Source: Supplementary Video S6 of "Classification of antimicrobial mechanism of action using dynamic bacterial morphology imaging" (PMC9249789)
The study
The authors film live Bacillus subtilis (strain 168) stained with a membrane dye and a nucleoid dye, and test whether changes in single cells over time can be used to sort antimicrobials by mechanism of action (cell membrane, cell wall, protein, DNA or RNA).

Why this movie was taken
It is one of a set of six, a 1% DMSO control plus one antimicrobial from each of the five classes. Here the cells receive rifampin, the representative of the RNA class, at 2.5 × MIC. FM4-64 (red) labels the cell membrane; SYTO-9 (green) labels the nucleoid. Cells lie on an LB agarose pad containing both dyes. Spinning disk confocal stacks (3 µm deep, 0.2 µm steps), shown as maximum projections, were taken every 3 min for 60 min. The clock at top left reads hh:mm:ss. According to the movie legend, the drug was added after 6 min, so the earliest frames show untreated cells. Scale bar probably 5 µm (stated for the matching figure, not for the movie).

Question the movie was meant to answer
Do the cell length, the membrane staining and the extent, shape and brightness of the nucleoid staining change after rifampin is added, and if so, when and how?

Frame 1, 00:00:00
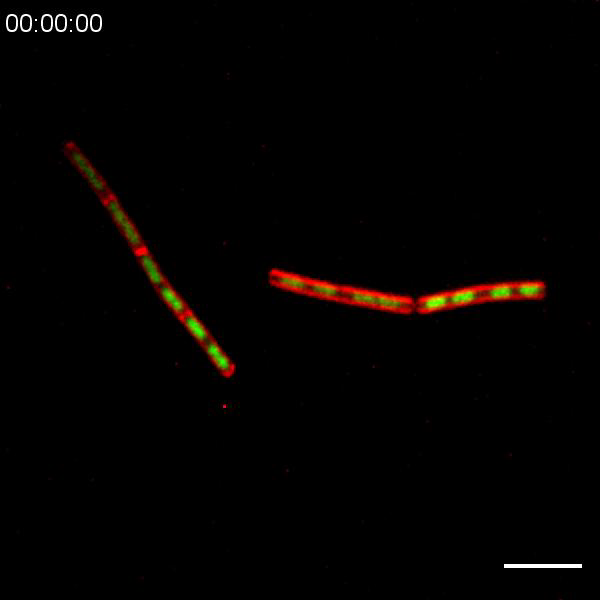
These are rod-shaped *Bacillus subtilis* cells growing as chains, because sister cells stay joined after division until wall enzymes cut the shared septum. Each rod lengthens by inserting wall and membrane along its sides, while its chromosomes replicate and separate before a septum forms between them. FM4-64 outlines the membrane and SYTO-9 marks the nucleoid, the chromosome folded with its proteins and nascent RNA.

Rifampin will bind the β subunit of RNA polymerase and block new transcripts just after initiation, while polymerases already elongating can finish. Growth should then falter as mRNA and ribosome supply run down. The nucleoid may also reorganize, since transcription helps shape it.

For now the cells are untreated and look like an actively growing population. The membranes are smooth and continuous. Three FM4-64 cross-bands divide the longer chain into four cells, the middle band being strongest. The other two rods meet at a notch where FM4-64 is weak and no septal band remains, so these sisters have probably already been cut apart. Discrete nucleoids sit along the cell axis with DNA-poor gaps between them, four lobes in each rod of the pair, as expected when chromosome segregation runs ahead of septation. SYTO-9 brightness differs between neighbours, probably from dye uptake or focal height, so each cell is best compared with itself.

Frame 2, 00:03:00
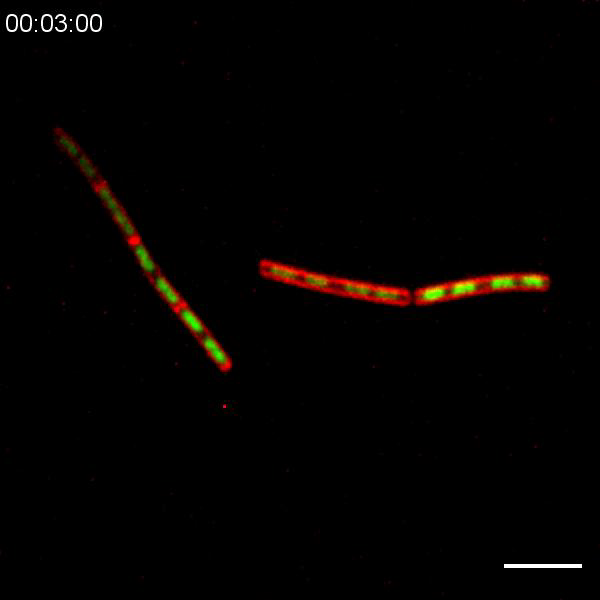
The untreated cells are still growing and segregating their chromosomes, which gives a baseline for rifampin. The longer chain and both rods of the notched pair lengthen by roughly 4 to 5% in three minutes. Sustained, that would mean doubling in very roughly 40 to 55 minutes, though one interval gives only a coarse rate. FM4-64 still outlines smooth, continuous membranes, so new envelope is keeping pace with the expanding surface.

In the dimmer rod of the pair, the two nucleoid lobes nearest the junction, nearly fused before, now have a clearer DNA-poor gap between them. The dim end cell of the longer chain likewise shows its elongated nucleoid resolving into two lobes. Sister chromosomes are probably being drawn apart as replicated origins separate and SMC condensin compacts each arm, although a slight focus change could sharpen such gaps. The notch between the paired rods looks the same as before, with weak FM4-64 and no septal band, so the sisters were probably already cut apart and still lie end to end.

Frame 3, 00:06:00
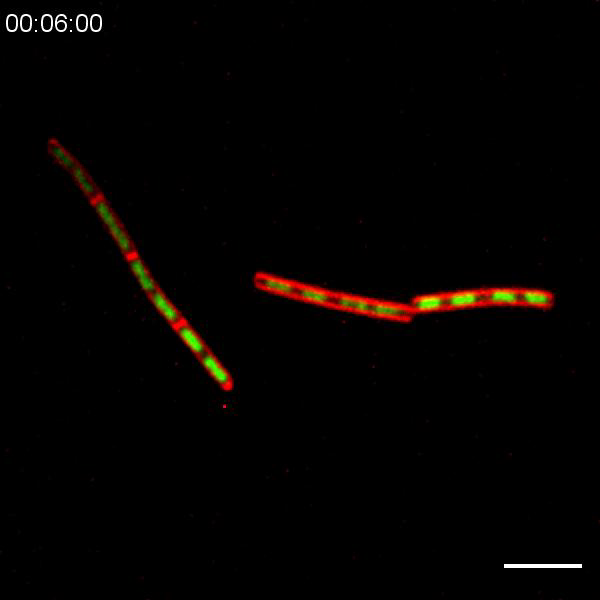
The cells are still growing, and at the notched pair the two sisters have come apart mechanically. Their facing poles no longer meet end to end: one has slipped sideways past the other and they now overlap slightly. This supports a completed septum already split by wall hydrolases. With each rod extending by roughly 4 to 6%, the free poles were probably pushed into each other until they slid, although a nudge from drug addition could also have displaced them.

In the longer chain, FM4-64 marks the septum next to the dim end cell more strongly relative to the walls beside it. This septum may be maturing, since a septum holds two stacked membranes, but sharper focus would look similar. Nucleoids keep their separate lobes and brightness, and the gap nearest the junction in the dimmer rod persists, favouring real segregation.

Rifampin goes on at about this time. In the paper's CCCP movie the cells have already lost SYTO-9 in the 06:00 frame, so the drug may just have reached the cells here too. No effect is recognizable yet, so this frame closes the baseline.

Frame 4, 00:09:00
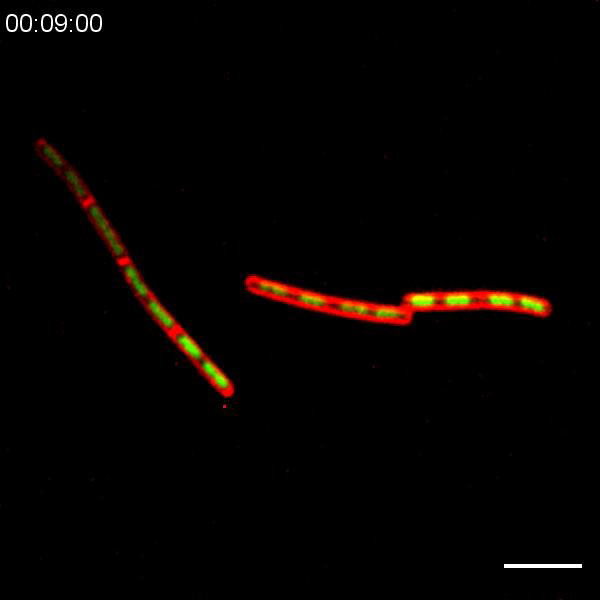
About three minutes into rifampin exposure, the cells are still elongating at nearly their untreated rate: the longer chain and each rod of the pair lengthen by roughly 3 to 6%. This is plausible even if initiation is already blocked, because existing mRNAs, ribosomes and wall-building enzymes can sustain growth for several minutes. The drug may also still be diffusing into the pad and cells.

The separated sister poles have slid further past each other, consistent with continued growth pushing free ends together. In the brighter rod of that pair, the central DNA-poor gap widens while the lobes stay discrete, so nucleoid separation continues without clear compaction or spreading.

Both rods of the pair now seem to be starting a new septum. A thin FM4-64 band crosses the central DNA-poor gap of the dimmer rod, where none was visible before, and a fainter one lies at the same place in the brighter rod. Division proteins made before the block probably assemble here once the sister chromosomes have cleared mid-cell. FM4-64 also brightens on all the cells together, so that overall rise probably reflects dye accumulation or focus rather than extra membrane.

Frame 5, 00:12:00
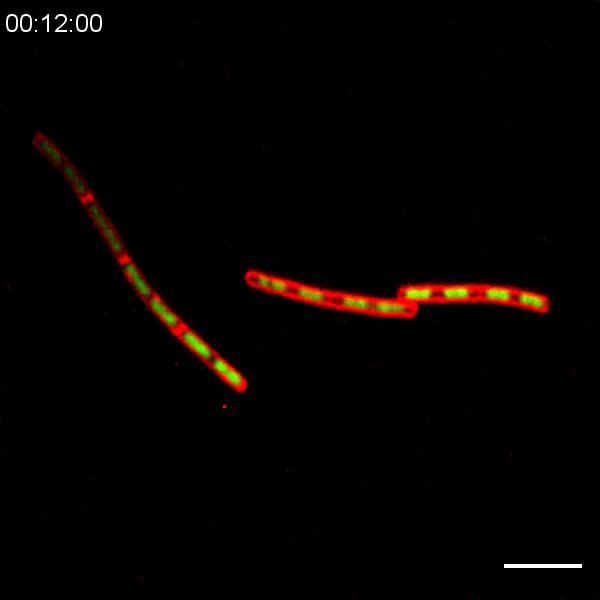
Six minutes after rifampin was added, the cells are still elongating. The longer chain lengthens by about 4% and each rod of the pair by about 3%, so no slowdown is clear yet. Proteins and mRNA made before the block probably still support wall and membrane synthesis, and FM4-64 shows the envelope remaining continuous. The thin mid-cell bands in both rods persist, which favours real division sites.

In the pair, the outer poles barely move while the overlap between the sister poles more than doubles, so growth is pushing the separated cells past each other. The longer chain now bends, with its brightest cell swinging outward. Septa still hold these cells together, so lengthening against friction with the pad probably makes the chain buckle.

In the dimmer rod, the central DNA-poor gap widens, and the nucleoid nearest the overlap extends rather than shrinking. Chromosomes are therefore still separating with the growing cell, with no consistent SYTO-9 sign of compaction or dispersal. Fading at the chain's dim end affects both dyes, which suggests tilt or focus.

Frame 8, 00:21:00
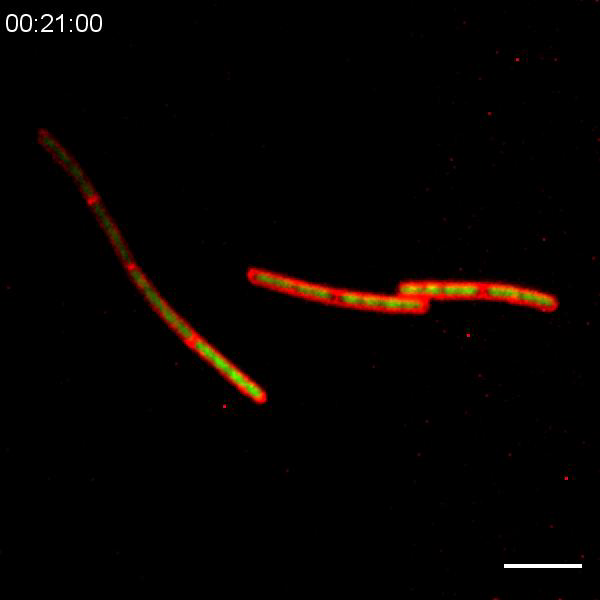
The nucleoids are losing their compact, lobed organization, the first clear response, beginning about nine minutes after rifampin. The longer chain changes first: between 12:00 and 15:00 the deep DNA-poor gaps inside its two brighter cells fill abruptly. The pair follows by 18:00 to 21:00, as four lobes per rod spread along the axis and begin to join into two long masses. The septa and a mid-cell gap still separate the masses. Lobes had been separating until now, so this reverses the trend. As transcripts run out, polysomes probably disassemble and stop excluding DNA, letting the chromosomes expand. In *E. coli*, rifampin expands nucleoids over a similar 10 to 20 minutes (PMC4488752), and in *B. subtilis* it weakens the exclusion of a large enzyme complex from the nucleoid (PMC8414670). Only the brighter rod clearly loses SYTO-9 intensity, so spreading does not require dimming.

Growth is slowing rather than stopping: cells lengthen about 6% over nine minutes, roughly half the earlier rate, probably as mRNA decays and proteins run short. FM4-64 still shows continuous envelopes, with no bulging or lysis. The mid-cell bands of both rods sharpen and cross the full width, so septation is advancing, though a projected ring would look the same as a closed septum.

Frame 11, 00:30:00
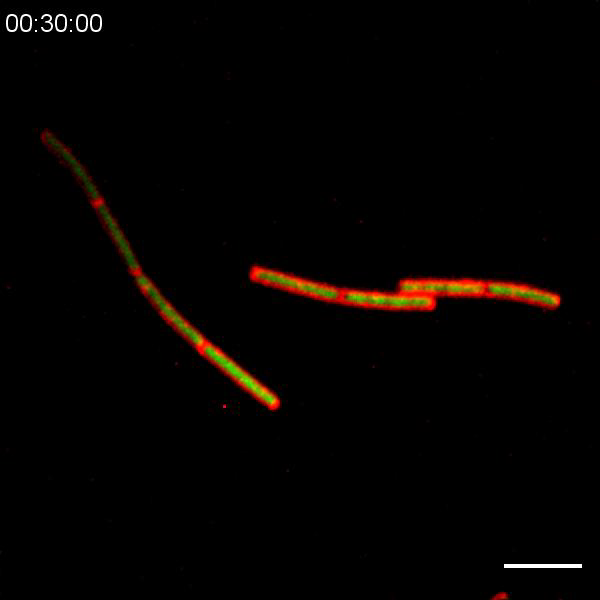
Growth keeps slowing up to 24 minutes after rifampin, but not equally: over nine minutes the longer chain lengthens about 4% and the dimmer rod about 3%, roughly a third or less of the untreated rate, while the brighter rod scarcely lengthens at all. Surviving mRNA is probably now too scarce to replace the proteins needed for elongation. FM4-64 outlines stay continuous, so the cells are slowing with intact envelopes rather than lysing.

The nucleoids continue to lose their lobes, gradually filling each compartment as smoother axial masses, as expected if transcription and polysomes no longer keep DNA partitioned. In the pair, they press closer to mid-cell, narrowing the DNA-poor gap from about 0.9 to 0.6 or 0.7 µm without crossing it. The dimmer rod's mid-cell band strengthens further, so division proteins already made could be finishing this septum, which would then bar the spreading DNA, although closure is not resolved.

By 27:00, fainter FM4-64 bands also appear midway along the outer half of both rods, where gaps between nucleoid lobes used to be. These are where the next division sites would be expected, but DNA has already spread across them. SYTO-9 brightness fluctuates between time points, so I read no further loss of staining.

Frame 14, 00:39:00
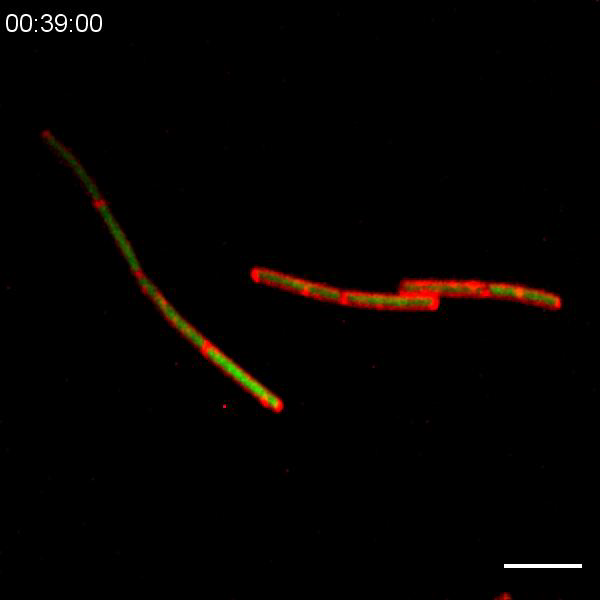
The cells have almost stopped elongating by 33 minutes after rifampin, with each chain or rod only about 0 to 2% longer over nine minutes and no clear gain after 36:00, but their membranes are still being remodelled. In both rods of the pair, the FM4-64 signal in the middle of the outer half-cell sharpens into a bright spot or bar. SYTO-9 dips only slightly there, whereas it falls almost to background at mid-cell, so the nucleoid still runs through these sites.

These sites lie where lobes were once separate, so new septa may have been started there with division proteins made before the block and then been overrun by spreading DNA. At 36:00 the dimmer rod's site looks like a bar across the cell, but by 39:00 most of the signal sits on one side. Off-centre membrane patches beside one mid-cell band, in the longer chain's third cell, and near the pole of its brightest cell point instead to local membrane clustering or infolding, perhaps as envelope growth loses coordination.

SYTO-9 dims in the pair, most in the brighter rod's inner half, while the chain's brightest cell stays strong. RNA loss could contribute, but dye or focus differences remain likely. The envelopes show no bulging or lysis.

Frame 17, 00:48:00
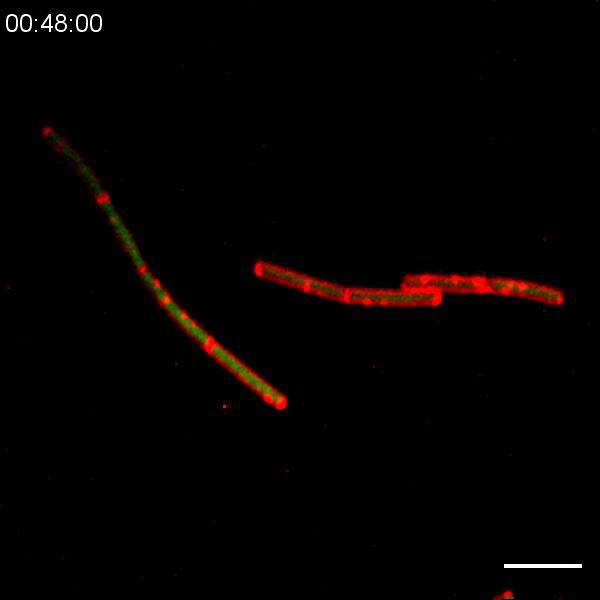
Elongation has stalled by 42 minutes after rifampin, with length changes now within measurement error, yet the membranes keep becoming patchier. FM4-64 patches multiply along the side walls: two build up and persist beside an unbroken nucleoid in the dimmer rod's inner compartment, and more stud the brighter rod and the chain's third cell. Because the DNA runs past many of them, these are probably lipid-rich clusters or infoldings rather than septa, perhaps because membrane synthesis outlasts wall extension. The dimmer rod's mid-cell band stays in place across the full width, with almost no SYTO-9 in its gap. Its outer site holds its position too, but the nucleoid only thins there, so that site may be a septum that never advanced. The brighter rod's outer site is now surrounded by patches, so a septum reading there is weaker.

SYTO-9 now falls clearly in the chain's previously brightest cell as well as the pair, while FM4-64 stays strong, so focus loss alone is unlikely. RNA depletion could contribute, as could altered dye retention. Bleaching alone fits poorly, because the paper's DMSO control keeps most of its SYTO-9 over the same hour, though imaging settings may differ. The remaining nucleoids form smooth axial strands inside envelopes that show no bulging or lysis.

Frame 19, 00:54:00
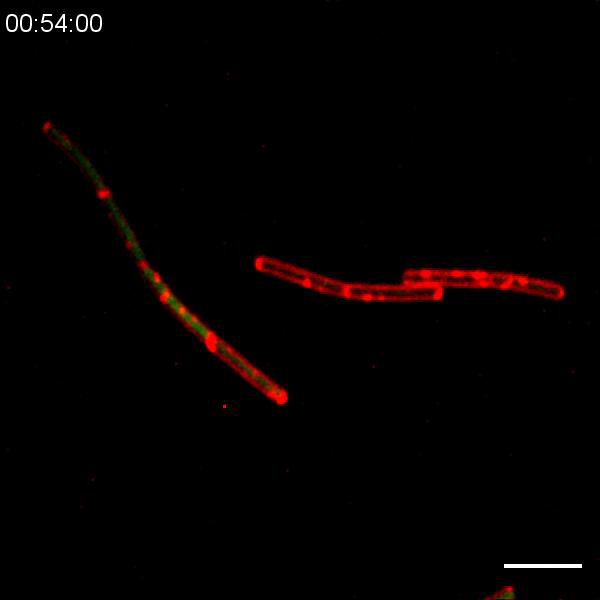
By 48 minutes after rifampin, the cells are losing SYTO-9 at different rates in neighbouring compartments, without growing or lysing. In the dimmer rod of the pair, the inner compartment dims ahead of the outer one at 51:00, and then both are almost empty. The brighter rod's outer half likewise fades after its inner half. In the chain, the end cell drops sharply while the third cell, across their septum, keeps its axial strand. Bleaching alone should dim neighbours proportionally, and RNA decay seems too gradual, so altered dye retention, perhaps from changed membrane potential or permeability, probably contributes. In the paper's CCCP movie, where a proton carrier collapses the proton gradient, SYTO-9 vanishes within one three-minute interval while the membranes stay outlined, so this dye can leave intact-looking cells quickly. Loss of signal does not show that the DNA is gone. Nor does the staggered loss show that a septum is closed, because the dye is bound to separate nucleoids.

FM4-64 outlines stay continuous, arguing against rupture but not subtle leakage. Most membrane patches persist in place, as expected for stable clusters or infoldings. In the brighter rod's outer half, patches on opposite walls are joined by a weaker slanted bar, which could be a fold or a linked pair of clusters.

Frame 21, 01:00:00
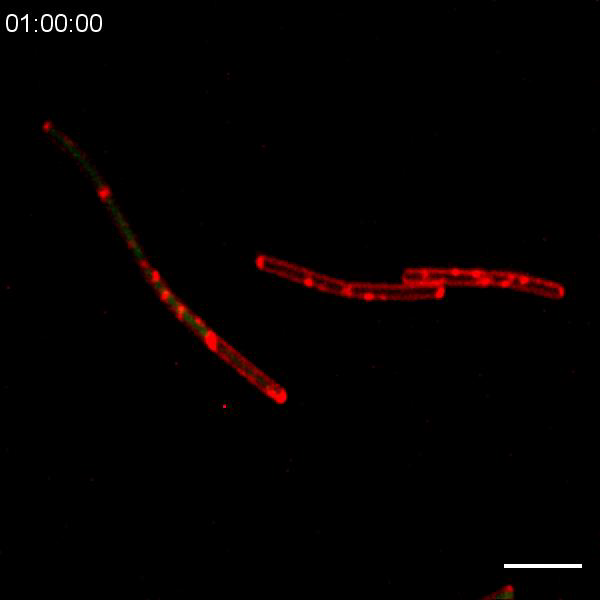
By 54 minutes after rifampin, the cells are in a stable arrest: no rod or chain measurably elongates, and FM4-64 outlines remain continuous without bulging or lysis. Both rods of the pair stay almost empty of SYTO-9, so their loss persists. The chain's end cell briefly brightens at 57:00 and then falls to its lowest level, so single-frame drops there are weak evidence for abrupt loss. Its neighbour keeps a faint axial strand, showing that cells still differ in the dye they hold. Depleted RNA and altered dye retention remain possible causes, with bleaching at most a contributor, since SYTO-9 largely survives the same hour in the paper's DMSO control.

Most membrane patches hold their positions, as expected for stable clusters or infoldings in a cell no longer extending its wall. Near the inner pole of the brighter rod, one site forms a bar across the cell at 57:00 that is fainter at 60:00, so a patch can look like a septum in a single projection. Similar patches appear in the paper's chloramphenicol movie but not in its DMSO control, so they seem to accompany blocked gene expression rather than rifampin specifically.

Overall, lobes merged as growth began to slow, membranes became patchy as growth stalled, and SYTO-9 fell last, consistent with existing gene products running down after transcription is blocked.

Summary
*Bacillus subtilis* rods lengthen by inserting wall and membrane while replicated chromosomes separate ahead of septation, and all of this depends on a continuing supply of mRNA and protein. Before rifampin (00:00–06:00), the cells elongated by 4 to 6% every three minutes, nucleoid lobes moved apart and a pair of sisters slid past each other. Growth continued through 12:00, probably on existing gene products, bending the chain, while thin mid-cell bands appeared in both rods of the pair from about 09:00.

Lobes merged into long axial masses, abruptly in the chain by 15:00 and in the pair by 18:00 to 24:00, probably because nascent RNA and polysomes no longer helped partition the DNA, while elongation roughly halved. Growth stopped by about 24:00 in the brighter rod and 36:00 elsewhere, with cells ending about 25 to 35% longer than at the start. Membrane bands and foci appeared from about 27:00 to 33:00 and multiplied by 48:00. SYTO-9 dimmed in the pair from the 30s and left it almost empty by 54:00 to 60:00. Envelopes stayed continuous without lysis, so the cells were arrested; whether they remained viable is unknown.

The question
All three features change. Elongation persists through 12:00, roughly halves by 21:00 and ends by about 36:00. The nucleoid changes shape first: separate lobes at 12:00 are merging by 15:00 to 21:00, filling more of each compartment. SYTO-9 brightness fluctuates, dims in the pair by 39:00, then falls clearly in all brighter cells at 48:00 to 60:00, unevenly between neighbours. FM4-64 stays on continuous outlines but becomes patchy from about 30:00.

The paper's DMSO control helps: over the same hour its cells keep growing, keep separate lobes and smooth membranes, and keep most of their SYTO-9, so bleaching or phototoxicity alone is unlikely. The late changes are not unique to rifampin, because some chloramphenicol-treated cells also become patchy and lose SYTO-9. Lobe merging is the better marker of the RNA class here. Causes remain inferred, and only two small groups of cells are followed.

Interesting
The expanded nucleoids keep their mid-cell gap, crossed by membrane bands that appear within minutes of rifampin and sharpen as growth slows. Existing division proteins may build septa after transcription is blocked. I am confident of the dimmer rod's band but unsure of closure, since a projected ring looks the same. Sites midway along the outer halves appear later, after DNA has spread over them, and never clearly divide the nucleoid. Imaging FtsZ-GFP and testing cytoplasmic GFP exchange by photobleaching would help.

Membrane foci mostly keep their positions between 48:00 and 60:00, often beside unbroken DNA. They could be lipid-rich domains or infoldings left when membrane synthesis outlasts wall extension. Simple depolarization is a poor explanation, because no such foci are visible in the CCCP movie. I am confident they persist, but their nature is a guess. Electron tomography, a second membrane dye and a fatty-acid synthesis inhibitor would discriminate.

SYTO-9 differs across one septum: at 60:00 the chain's third cell keeps a strand while the end cell is nearly dark, although the end cell's signal fluctuated earlier. CCCP empties cells of SYTO-9 within three minutes, so the dye may depend on the proton gradient, and sisters may lose it at different times; confidence is low. A voltage dye, propidium iodide and a HbsU-GFP nucleoid marker would separate dye loss from DNA loss.

